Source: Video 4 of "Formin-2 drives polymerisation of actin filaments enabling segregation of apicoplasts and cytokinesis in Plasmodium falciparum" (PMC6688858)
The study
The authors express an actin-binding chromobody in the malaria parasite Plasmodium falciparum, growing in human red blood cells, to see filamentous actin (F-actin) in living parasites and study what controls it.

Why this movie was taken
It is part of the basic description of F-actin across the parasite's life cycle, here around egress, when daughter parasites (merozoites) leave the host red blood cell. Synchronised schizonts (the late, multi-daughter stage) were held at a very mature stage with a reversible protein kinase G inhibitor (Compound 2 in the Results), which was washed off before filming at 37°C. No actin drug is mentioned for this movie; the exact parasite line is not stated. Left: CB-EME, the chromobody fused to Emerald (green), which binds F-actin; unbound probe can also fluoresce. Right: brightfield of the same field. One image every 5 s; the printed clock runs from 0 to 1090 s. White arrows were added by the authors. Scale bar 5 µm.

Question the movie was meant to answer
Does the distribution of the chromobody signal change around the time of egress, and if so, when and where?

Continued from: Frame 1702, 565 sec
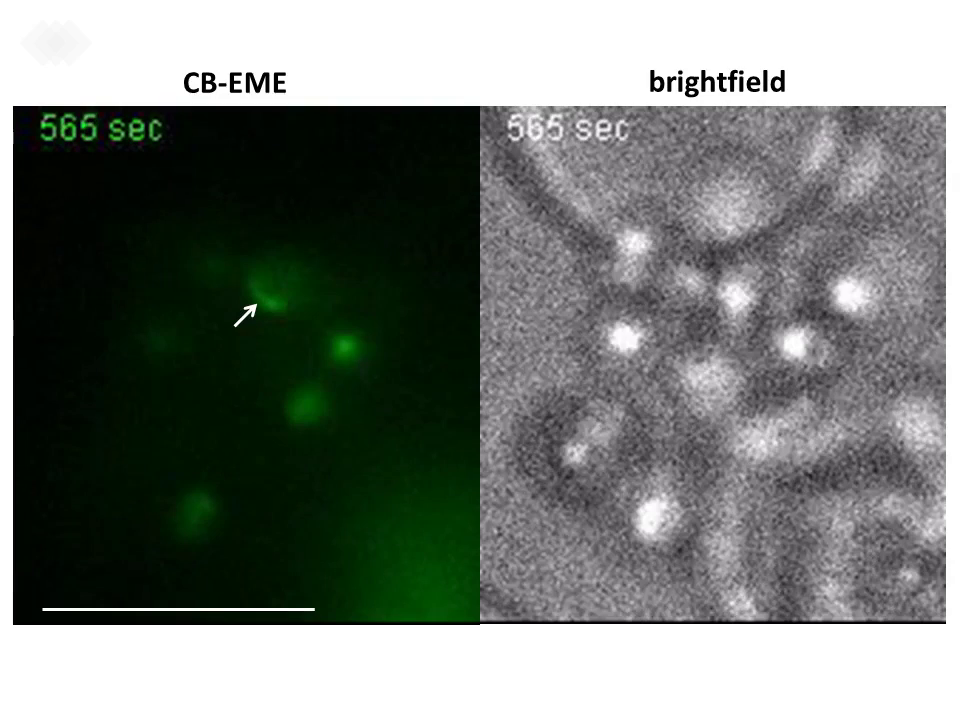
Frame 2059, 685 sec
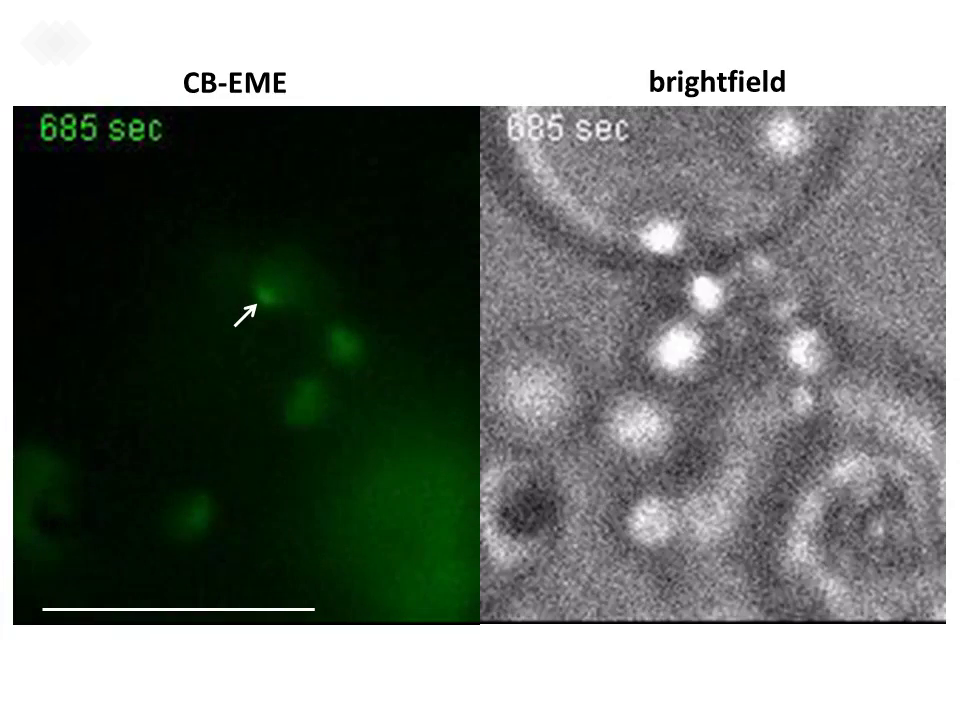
The freed merozoites keep their polarised chromobody to almost four minutes after egress, so polar F-actin looks like a lasting state of the released parasite rather than a brief pulse. The arrowed pool stays on one edge of its cell body, compact by 605 s, a thin crescent around 625-645 s, then a smaller, dimmer focus. Tilting could explain these shapes; bleaching, defocus or slow filament loss could explain the dimming. The next merozoite's central spot broadens again, and the lowest briefly regains a sharp focus at 665 s.

These chromobody-positive merozoites hold their places, while many refractile bodies in brightfield shift or lack a matching signal, so attachment is likely. One body stays at the red cell's rim and another lies within its outline from 585 s, but without visible deformation these may only rest against or over the cell.

A dark-haloed body beside the lowest merozoite, out of focus and carrying a faint chromobody haze by 580-590 s, drifts away from the cluster. By 615-625 s it comes into focus as a haemozoin-like crystal about 0.9 µm across, with chromobody around it and no host outline. Because it drifts out from among the daughters, it is most likely this schizont's discarded residual body, still holding probe and possibly F-actin, rather than another infected cell.

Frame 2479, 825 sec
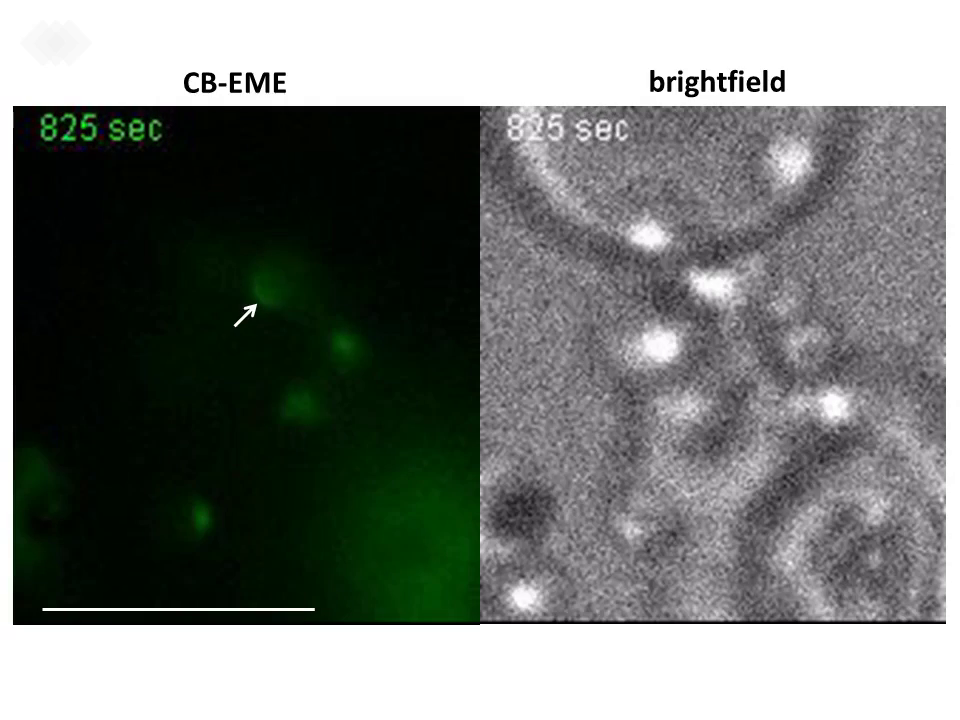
The freed merozoites keep their polarised F-actin past six minutes after egress, but its sharpness changes separately in each cell. The arrowed pool stays distinct to about 765 s, nearly vanishes by 780 s, and returns as a dim crescent on the same edge by 805-825 s. Meanwhile the lowest merozoite goes from diffuse to a compact focus at one side by 800 s, still present at 825 s. Because one fades as the other sharpens, bleaching or a uniform focus shift cannot explain both. Individual tilting probably can, since refractile bodies near the arrow reorient from 755 s, and the return to the same edge fits one pool turning out of view; local filament turnover remains possible.

A merozoite-sized body without a distinct chromobody focus drifts in from about 730 s and stops by 800 s at the edge of the neighbouring schizont, probably caught there. The uninfected-looking red cell's rim stays smooth, so contact has not led to visible invasion.

The haemozoin-like body still lacks a clear host outline, as a discarded residual body would, though it is partly out of view.

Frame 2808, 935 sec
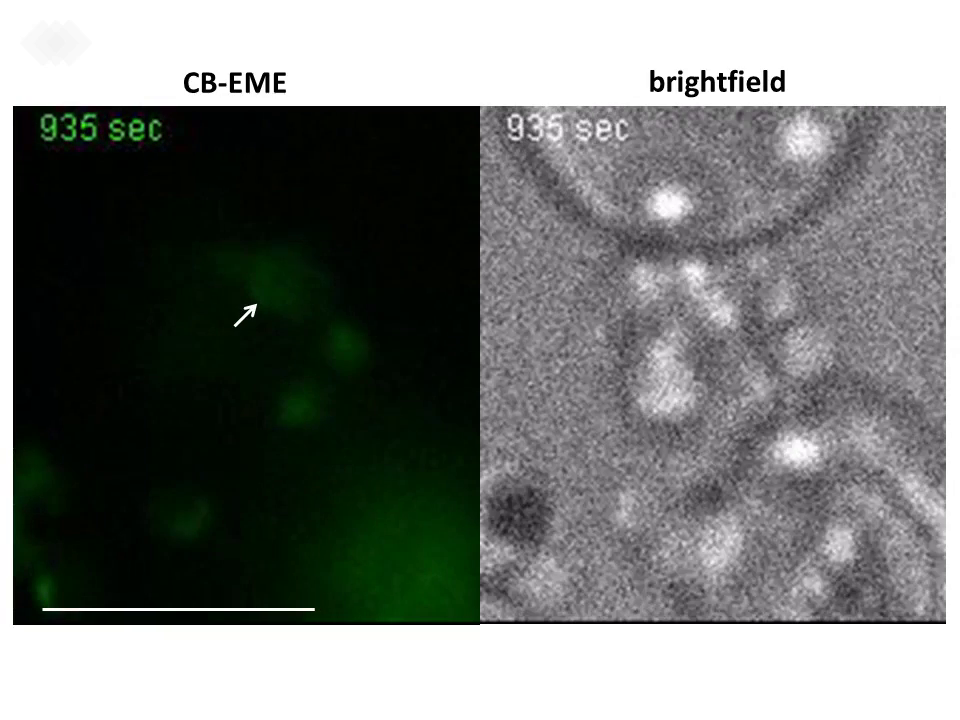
The freed merozoites remain loosely held near one another about eight minutes after egress, but their polarised F-actin is now harder to see. The lowest merozoite's focus spreads and dims by 840-860 s, returns as a short crescent at 875 s and a spot at 915 s, then becomes a faint cup around a darker centre. This recurrence favours one pool viewed from changing angles, though filament turnover could contribute. The arrowed merozoite keeps only a faint edge until about 875 s, ending as diffuse haze. By 935 s the signals are broad together as brightfield contrast also shifts, so defocus, with some bleaching, explains this better than coordinated disassembly.

The merozoite-sized body at the uninfected-looking red cell's rim comes to lie inside its outline from about 875 s. Without visible denting or later membrane distortion, it more likely lies over or under the cell than has invaded. The body caught on the neighbouring schizont moves with that cell's edge, supporting adhesion.

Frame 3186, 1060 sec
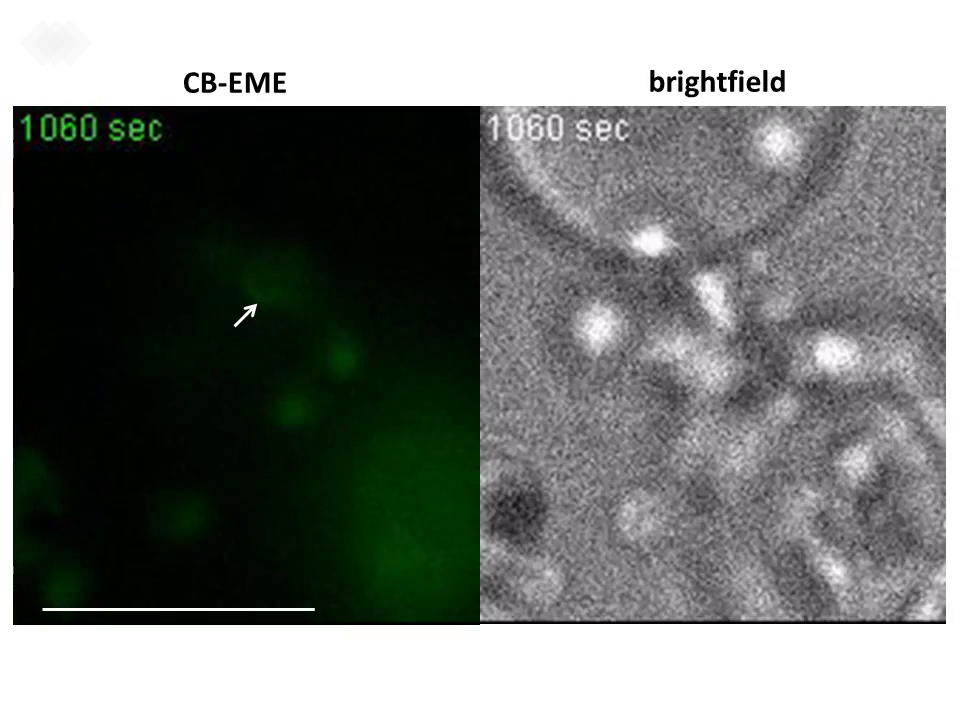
The freed merozoites still hold a polarised F-actin pool at nearly ten minutes after egress. At 955-975 s the arrowed cell regains a small focus on its original edge, and the lowest merozoite narrows from a cup to an off-centre focus. This recovery supports defocus over filament loss at 935 s, though reassembly could look similar. The arrowed edge then comes and goes, showing as a distinct short streak again at 1020 s and weakening to a faint line by 1060 s, while the lowest merozoite stays broad and dim. The pool thus outlasts each disappearance, but bleaching and filament loss still cannot be separated in the overall dimming this late.

The chromobody-positive merozoites barely travel, while nearby refractile bodies pair, separate and turn without clear directed movement, as loosely tethered cells or debris would. The body inside the uninfected-looking red cell's outline shifts back to its rim, which further favours surface contact over invasion. In other work, merozoites quickly lose the ability to invade within minutes of egress [PMC13212327], so these may be past their best, although the movie does not test this. The neighbouring schizont stays unruptured.

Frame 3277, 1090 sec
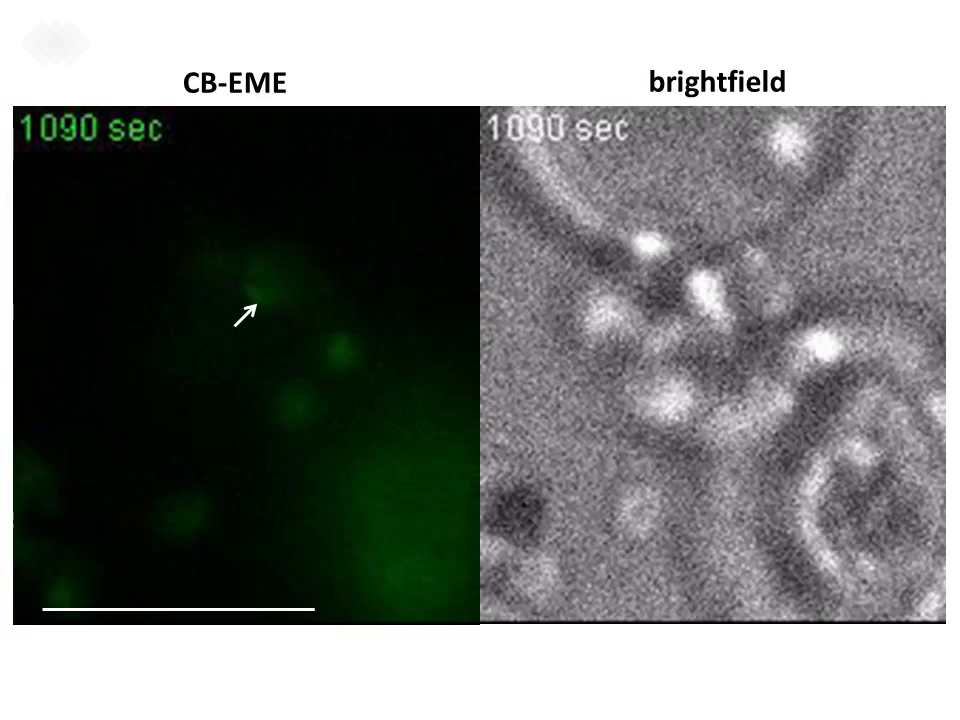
The freed merozoites end the movie still clustered just over ten minutes after egress. Nearby refractile bodies join into a curved chain reaching the neighbouring schizont by 1070-1085 s, and the chain is partly broken up by 1090 s. They jostle back and forth with little net travel, as cells or debris held by flexible membrane remnants would; undirected drift is also possible, but gliding would probably carry them further.

Polar F-actin is now dim but still detectable. The arrowed merozoite shows a short streak on its original edge at 1075 s and keeps a curved edge there to 1090 s, its neighbour holds a compact signal that sharpens from 1080 s, and the lowest stays diffuse. These unequal changes again suggest tilting and focus, on top of late fading.

Overall, chromobody stays broadly distributed until about 430 s, narrows to compact spots in two merozoites from 435 s, before the daughters burst outward, and lies at one side of several freed merozoites within a minute of that burst. Focus changes blur the exact onset. Assembly at egress is the likely reading, but which pole it is remains unknown. No invasion is visible, and the neighbouring schizont remains intact.

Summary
A *P. falciparum* schizont packs its daughter merozoites around a haemozoin-filled food vacuole. In other work, protein kinase G triggers the proteases that open the vacuole and red cell membranes; actin is needed for invasion but not for egress [PMC5557482]. After inhibitor washout, this schizont stayed outwardly quiet until about 410 s. Chromobody filled the merozoites broadly and bordered the food vacuole, while isolated spots came and went, one lasting some 20 s, as the cell rolled or changed focus. By 420 s the cluster was compact and the host outline had drawn in; the outline faded by 435 s, and merozoites burst outward at 450-455 s. Compact spots appeared in two merozoites at 435 s and stayed in place to 450 s. Separate foci were distinct by 465-475 s, and by 495 s several freed merozoites carried chromobody at one side, probably polar F-actin. In the arrowed cell it stayed on one edge, clear to about 765 s, then dimmer, repeatedly fading and returning to the same edge until the end. The tracked merozoites barely travelled, and no invasion was visible.

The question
Yes: the chromobody distribution changes around egress, but the movie answers only partly. Before rupture the signal is broad within merozoites, without matching polar spots (0 and 195 s). Afterwards it concentrates at one side of several merozoites (495 s), and the arrowed cell still shows this at 685 s. The first lasting compact spots are at 435 s, after the host outline draws in but before the daughters scatter, and signals reappear at the same places at 460 s. The change is therefore first seen close to rupture. However, the focal plane shifts between 430 and 435 s and again near 455 s, so earlier foci could have been out of view. Without an apical marker the pole is unidentified. Crowded unbound probe remains possible, and packing inside the schizont could have masked earlier polarity. Late dimming (1090 s) may be bleaching, defocus or filament loss.

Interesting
1. Chromobody lines the food vacuole before egress and rings it at 430 s. A body around haemozoin, out of focus beside the freed merozoites and then sharp by 615-625 s, still carries chromobody and has no host outline. It is most likely this schizont's residual body, which may hold F-actin that once linked the daughters. I am fairly sure of the structure, less of filaments. Test: three-dimensional imaging with a membrane marker, with actin deletion or depolymerisation.

2. Merozoites with polar chromobody hold their places: two stayed within about 0.3 µm of their starting points from 500 to 1090 s, and a third within 1 µm. Polar F-actin may not be enough for gliding, or membrane remnants or adhesion may hold these cells. I am fairly sure of the low travel, unsure of the cause. Test: label host membrane, separate merozoites by gentle flow, and track gliding alongside an apical marker.

3. Polarity differs between sister merozoites: some show sharp foci, others look diffuse, and two changed in opposite directions between 765 and 800 s. Tilting is likelier than filament turnover, because the arrowed pool returns to the same edge; my confidence in real differences is low. Test: fast volumetric imaging with an apical marker and a cytosolic reference, plus photobleaching recovery.

